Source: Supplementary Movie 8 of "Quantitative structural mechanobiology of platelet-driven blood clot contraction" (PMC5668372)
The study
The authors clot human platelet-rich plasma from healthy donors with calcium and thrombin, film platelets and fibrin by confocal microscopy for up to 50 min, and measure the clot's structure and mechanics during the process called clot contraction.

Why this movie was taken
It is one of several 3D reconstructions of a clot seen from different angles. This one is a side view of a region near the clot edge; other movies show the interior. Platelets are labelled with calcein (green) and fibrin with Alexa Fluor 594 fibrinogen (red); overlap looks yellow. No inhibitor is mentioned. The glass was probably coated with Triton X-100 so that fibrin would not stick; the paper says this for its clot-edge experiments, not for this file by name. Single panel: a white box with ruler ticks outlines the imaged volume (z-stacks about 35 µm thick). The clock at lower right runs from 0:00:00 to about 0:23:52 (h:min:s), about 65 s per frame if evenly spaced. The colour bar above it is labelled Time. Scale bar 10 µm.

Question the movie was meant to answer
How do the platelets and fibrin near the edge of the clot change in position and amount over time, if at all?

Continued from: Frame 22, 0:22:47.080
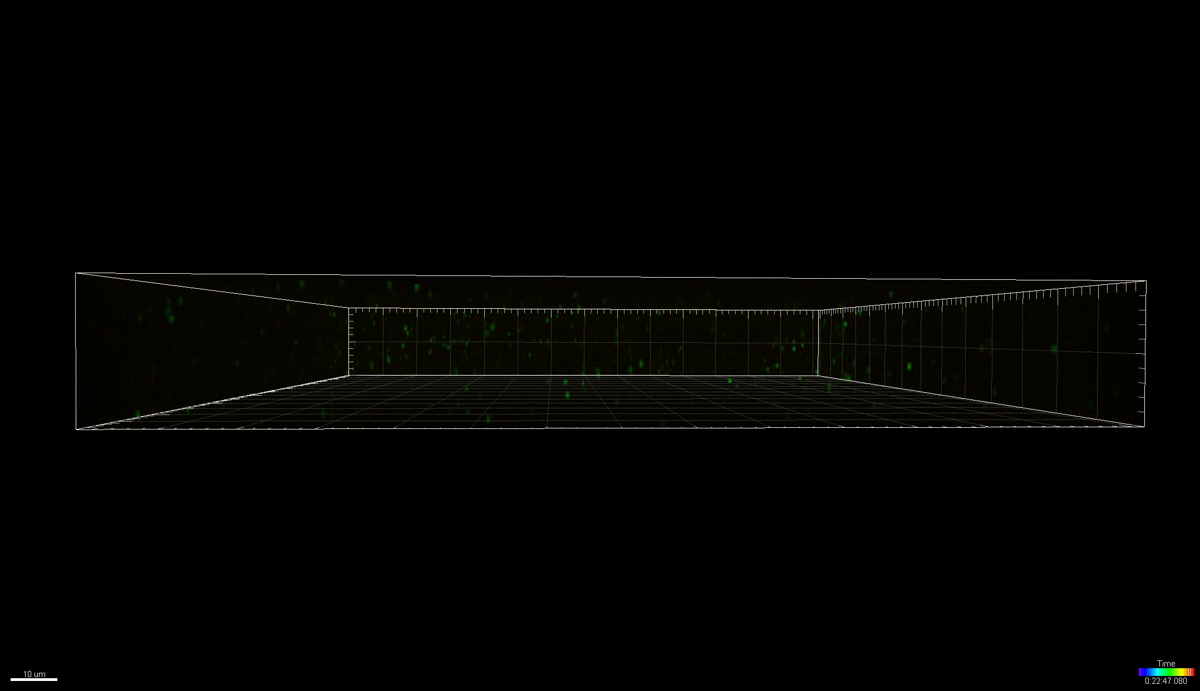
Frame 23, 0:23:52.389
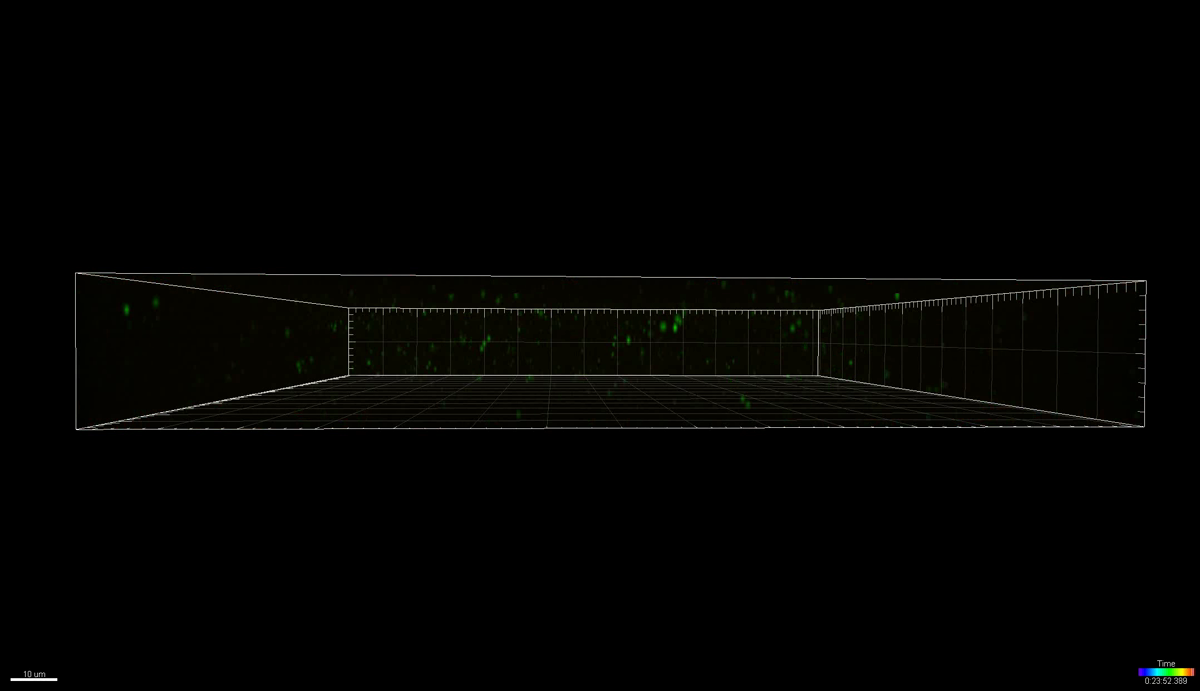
The clot stays gone, and the space it left holds fluid with loose, calcein-positive bodies. Fibrin does not return at any height, so the network has neither relaxed back into the region nor left a visible layer on the floor. The departure was therefore a lasting retreat or detachment, not a brief swing out of view.

Hardly any body can be matched to its position a minute earlier, and several brighter ones now sit together high in the middle. Cells held by fibrin kept recognisable neighbours for about 20 minutes, so these are probably free, carried by serum flow or Brownian motion. Most look about 1 µm across and the largest about 1.5 µm, smaller and dimmer than the platelets that sat in the clot. Fragments or shed vesicles are therefore as likely as small single platelets. Their calcein points to intact membranes, but without fibrin to grip they cannot transmit force to the clot.

Near this edge, then, slow shear of the upper clot over a held base gave way to sudden retreat and almost complete loss of fibrin and attached platelets.

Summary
Activated platelets grip fibrin through αIIbβ3 and, as known from other work, pull it with myosin IIA; network attachments determine whether that pull becomes movement. From the first minutes the upper clot slid toward the two large aggregates while platelets on the floor stayed put: about 1.2 µm by 0:03:15, then more slowly, reaching about 2 µm by 0:09:45. Fibrin signal rose meanwhile across the network and especially on the platelets. By 0:13–0:16, upper platelets were also sinking, and by 0:19:32 the shear was growing. At 0:20:37 it accelerated, to about 3 µm per minute at the roof. At 0:21:42 the clot was caught in rapid retreat; its wedge shape and streaked platelets largely reflect motion during the scan. By 0:22:47, all the clot was gone, and at 0:23:52 only loose calcein-positive bodies remained. Slow tension building followed by failing adhesion probably explains this sequence, but the movie measures neither force nor myosin activity.

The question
Platelets and fibrin near the edge first shift by micrometres in a height-graded shear, then move inward together and leave the region. The movie answers clearly for position: compare 0:00:00 and 0:09:45 (slow sideways creep above a fixed floor), 0:16:17 (sinking and shear), 0:21:42 (retreat under way) and 0:23:52 (clot gone). It answers only partly for amount. Calcein-positive material stays nearly constant until the retreat, while fibrin signal rises, most clearly in the first ten minutes; seen from above, the area with bright fibrin grows from about 41% to 56% by 0:19:32. That argues against bleaching, but compaction, continued polymerisation and projected brightness cannot be separated. Local platelet and fibrin content finally falls to almost nothing, by departure rather than destruction, as far as the frames show. One region also cannot show whether other edges behave alike.

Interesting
1. The base held for about 20 minutes while the top sheared, then let go within a minute or two. Adhesion probably stores tension and sets when the edge retreats. I am fairly confident about the temporary anchorage, less so about stored tension. Vary glass adhesiveness, and add blebbistatin just before release: recoil of stored tension should persist, whereas motion needing ongoing myosin pulling should slow.

2. Fibrin signal on the platelets rises early, before most of the movement. Overlapping fibrin covers about 41% of the calcein-positive area at the start and 69% by 0:09:45, while calcein stays nearly steady. Platelets may be gathering fibrin onto themselves, but continued polymerisation could contribute. Confidence is moderate. Repeating the measurement with blebbistatin, and with platelet-free plasma for the network, would separate the two.

3. Calcein-positive bodies with little visible fibrin remain in the cleared space. They may be small platelets that never attached, cells shed during retreat, or fragments, which their size of about 1–1.5 µm also allows. I am confident they are loose, but not about their origin. Track them at higher speed, and stain for CD41, activated αIIbβ3 and phosphatidylserine.

